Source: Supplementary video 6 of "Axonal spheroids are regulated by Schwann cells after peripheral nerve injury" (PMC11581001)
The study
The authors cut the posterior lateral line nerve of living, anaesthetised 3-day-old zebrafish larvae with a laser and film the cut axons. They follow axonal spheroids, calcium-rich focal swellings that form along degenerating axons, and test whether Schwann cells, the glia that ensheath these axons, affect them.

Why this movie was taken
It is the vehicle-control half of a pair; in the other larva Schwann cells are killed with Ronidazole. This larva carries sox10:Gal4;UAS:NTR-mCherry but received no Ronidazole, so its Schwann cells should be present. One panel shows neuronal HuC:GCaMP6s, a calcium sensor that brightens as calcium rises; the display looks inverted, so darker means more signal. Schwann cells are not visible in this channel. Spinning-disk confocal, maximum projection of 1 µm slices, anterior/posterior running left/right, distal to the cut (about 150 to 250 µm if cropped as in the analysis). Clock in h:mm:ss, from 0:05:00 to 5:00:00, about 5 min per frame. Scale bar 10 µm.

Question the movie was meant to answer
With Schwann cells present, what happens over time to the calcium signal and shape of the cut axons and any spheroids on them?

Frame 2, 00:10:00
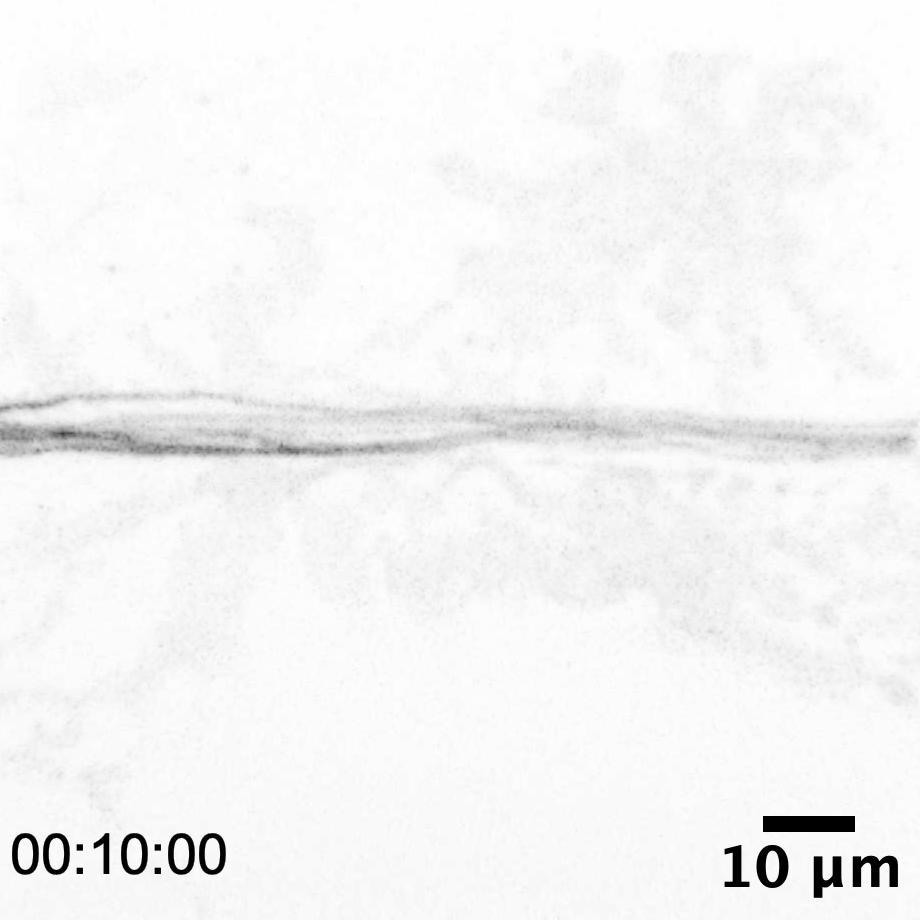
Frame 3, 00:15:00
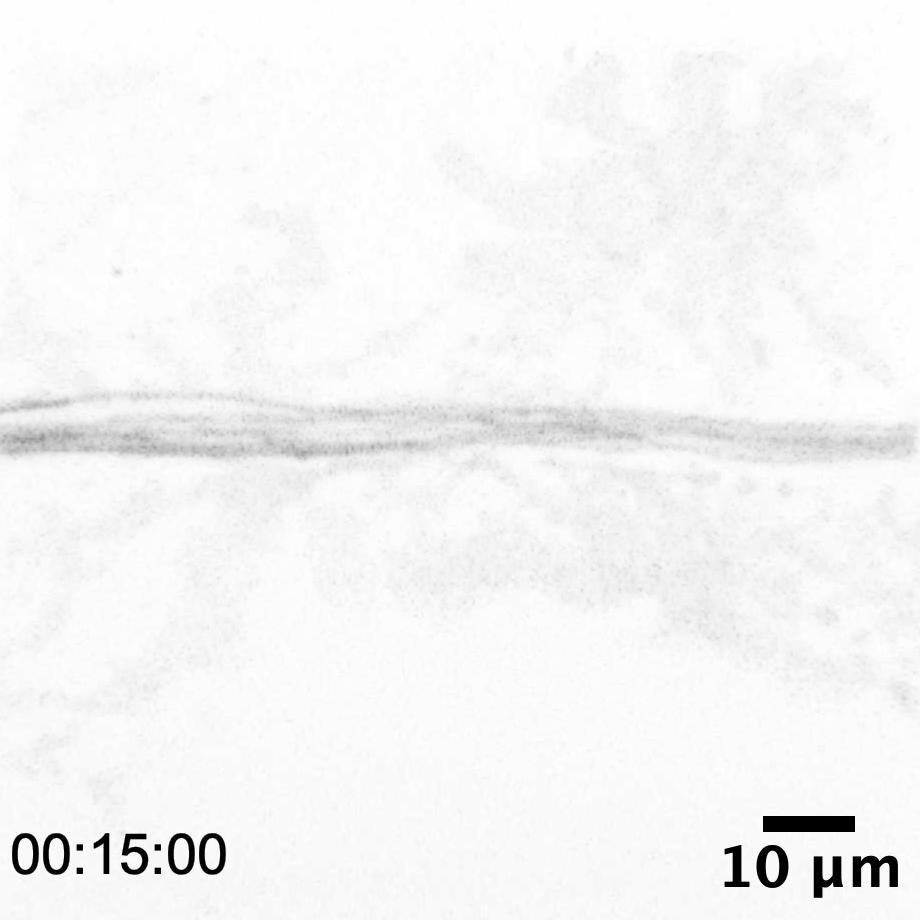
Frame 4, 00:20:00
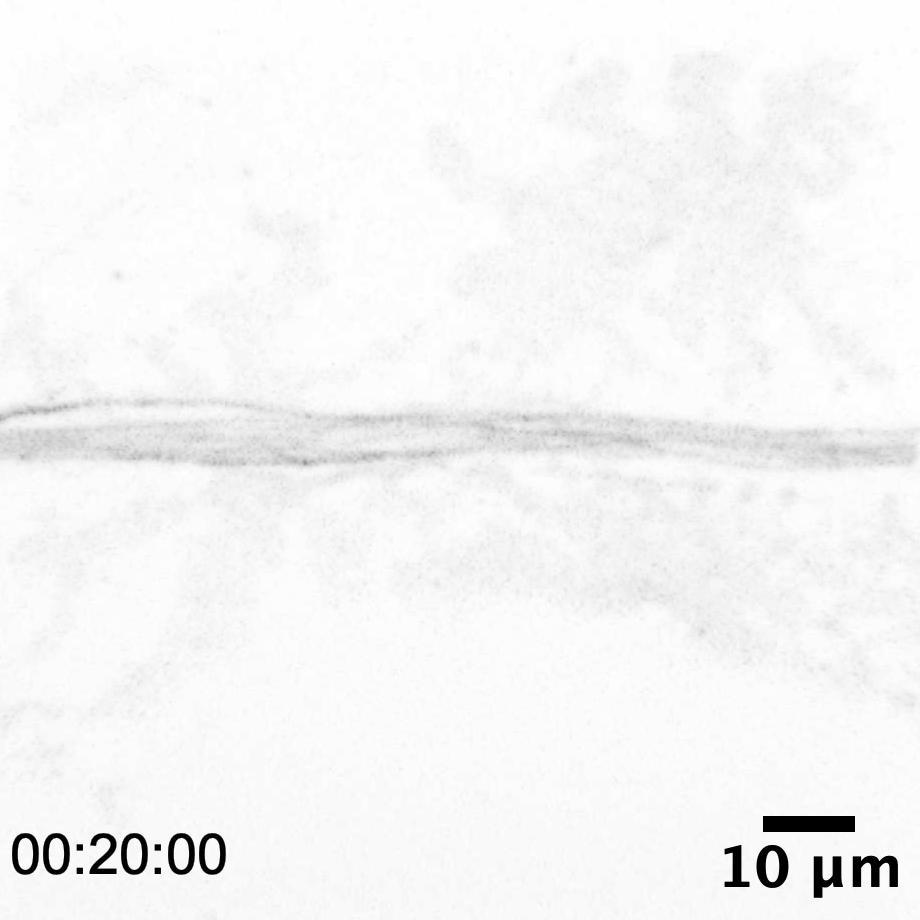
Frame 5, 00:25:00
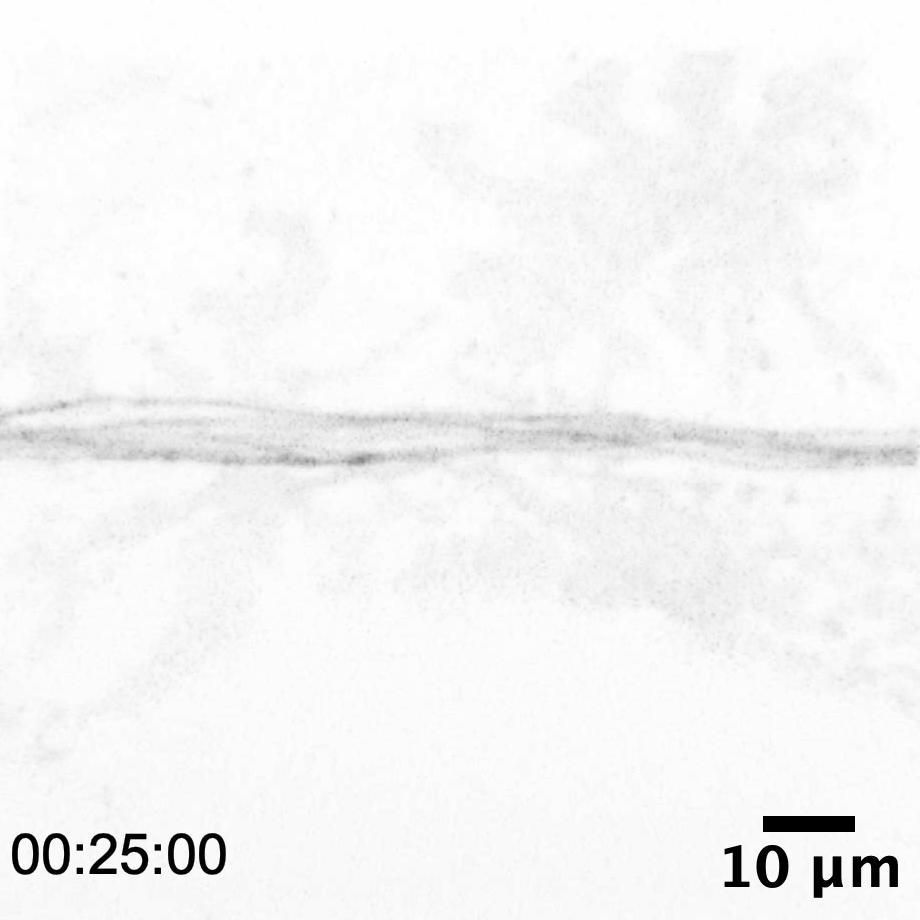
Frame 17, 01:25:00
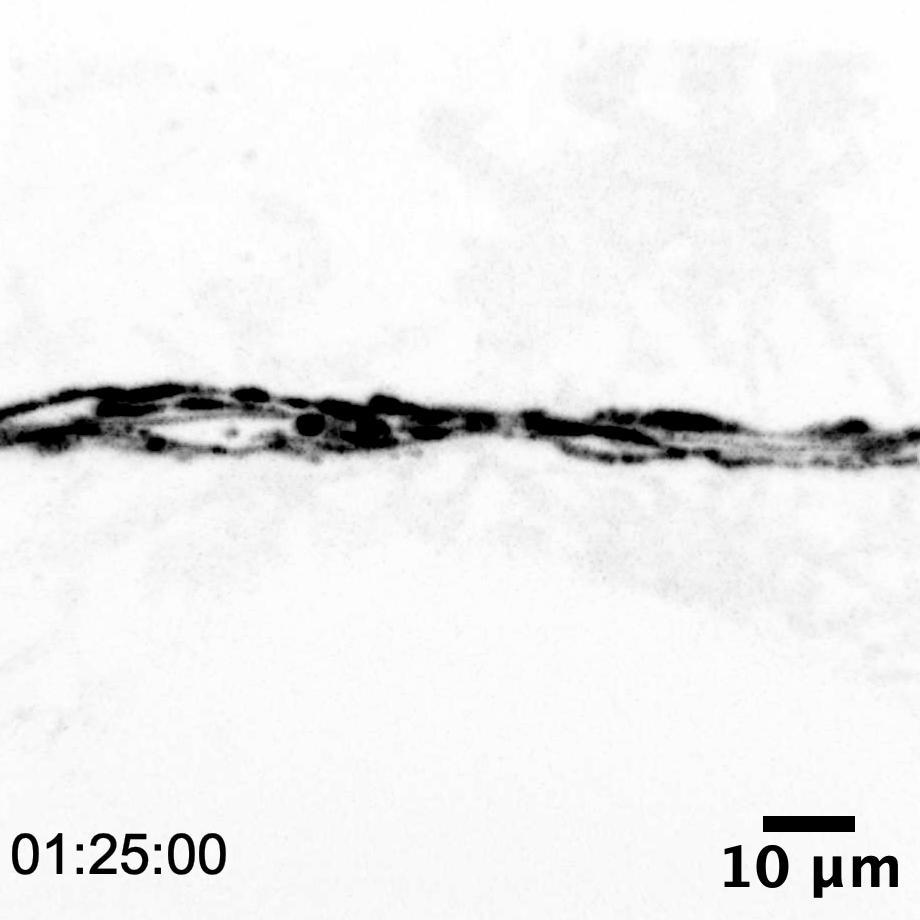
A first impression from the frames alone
The same stretch of nerve repeatedly bears the largest spheroids as different axons fail. A local GCaMP6s patch appears here at 0:25-0:35. Swellings occupy the same stretch at 0:45, two rounded bodies sit there at 1:00, a body about 9 µm long at 1:10 and a large cluster at 1:20-1:25. Several of these seem to belong to different axons. A shared location suggests an extrinsic cue such as a Schwann cell nucleus or boundary, a branch point or local compression, which bears directly on the study's question. Overlap of fibres where they converge could mimic a hotspot.

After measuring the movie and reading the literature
Cut nerve fibres may share swelling spots
In one cut zebrafish nerve, at least two fibres lighting up minutes apart formed their largest early swellings within about 5 µm of each other, but what sets that spot is untested and overlap of fibres is not excluded.

Three tests that would settle this could not be run: z slices for single axons, the Schwann channel for this larva, and more larvae. The cause is therefore untested.

After the cut, axons of the lateral line nerve fail in turn. A few fill with calcium, swell into beads and fade, and then others follow. The first reader saw that one stretch, 30-40 µm from the anterior edge, keeps bearing the biggest beads.

As a description that holds. The thickest column lies at 33-41 µm in 12 of 12 frames from 0:35 to 1:30. The first wave, in the lower lane, peaks at 33.7 µm. An axon in the upper lane lights as a tube at 1:00 and by 1:05 carries a 9.6 µm body at 36.3 µm. A third profile, lower lane, peaks at 38.1 µm but might be the first axon again. Random shifts of all three give p=0.004-0.008, but the stretch was picked after being seen. The clearest two-axon pair alone gives p=0.055, and new swelling at 1:20-1:30 does not recur there. The nerve is also widest at 25-35 µm before swelling, so overlap of fibres remains possible.

Is a Schwann cell the cue? In movie 4 the tallest early body lies on a Schwann soma in the first two waves. Yet newly added swelling follows the somata in only 1 of 4 waves, and just 1 of 6 wave pairs shares sites.

Movie 7 comes from a larva treated to remove Schwann cells. Here 3 of 6 wave pairs share sites, one surviving correction for six tests. Two of the three rest on the fourth wave, where my drift correction had reached its limit. Ablation was not checked in that movie; Fig. 6a shows an empty sox10 channel for a treated larva. This argues, weakly, against Schwann cells as the sole cause.

My reading, inferred at 0.4, is that local geometry or packing gives neighbouring axons the same place to bulge. Nothing here tests that mechanism.

In the parts I read, the paper does not map where spheroids form; it says only that fate shows no obvious relation to location. Several figures and supplements stayed unopened. The nearest paper finds fewer axon fragments in this nerve without Schwann cells, and another shows surroundings placing varicosities on cultured axons. What would be new is site sharing among axons, seen here in one stretch of one larva. It is a lead, to be tested by tracing single axons in many larvae of both treatments.

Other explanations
(1) Schwann soma sets the site: 0.2; not testable in movie 6, which has no Schwann channel. For (movie 4): the tallest early body is at 68.0 and 66.3 µm in the first two waves, soma peak 67-68 µm; mean new swelling is higher within somata in 4 of 4 waves (0.27/0.14, 0.45/0.35, 1.26/0.96, 1.64/1.37 µm). Against: new swelling correlates with somata in 1 of 4 waves (p=0.042; others 0.18, 0.16, 0.15); the fourth wave's tallest new site, 25.0 µm, is off soma; the left soma (3-16 µm) bears no leading new peak in the first two waves. Recurrence in the ablated larva argues against it as sole cause, weakly.
(2) Projection overlap, or one axon relighting: 0.25; cannot be excluded without z. For: baseline nerve is widest at 25-35 µm (6.6-6.7 vs 3.4-6.2 µm elsewhere); baseline predicts f16-18 swelling (r=0.41, p=0.029). Against: f12-14 bodies are separate and in different lanes; baseline does not significantly predict A (p=0.35), B upper (p=0.11) or B lower (p=0.78).
(3) Chance: 0.15; one stretch, post hoc.
(4) Drift, focus or saturation: under 0.05 for f7-14.

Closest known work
Nearest, passages opened: PMC3780720, same nerve; beading then fragmentation, timing varying between axons; fewer fragments without Schwann cells, timing unchanged. What is left as new: several axons sharing a swelling site, seen here in one stretch of one larva.
PMC9406316 (passages opened): cultured CNS axons form varicosities only over holes of the support film; same principle that surroundings set place, but not degenerating.
PMC7508847 (passages opened): calcium-rich spheroids in cultured severed sympathetic axons; no shared site in passages read.
PMC8785443 (opening only): transverse compression induces varicosities. PMC12848573 (opening only): regenerating lateral line axons defasciculate at fixed branching points. Vaquié-type actin spheres are recalled from memory; checks did not find that paper.

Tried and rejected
Drift in the main movie: registration leaves the site. Saturation: small before f15. Baseline brightness as predictor: not significant for A or B, significant for f16-18. Recurrence at f16-18: not found. Schwann soma as general predictor in movie 4: 1 of 4 waves. Site sharing in movie 4: 1 of 6 pairs. Total-thickness correlations in movies 4 and 7 were replaced by newly added swelling because old bodies persist. Correction to my first version: movie 7 registration hit its 60 px limit by f31, not f36.

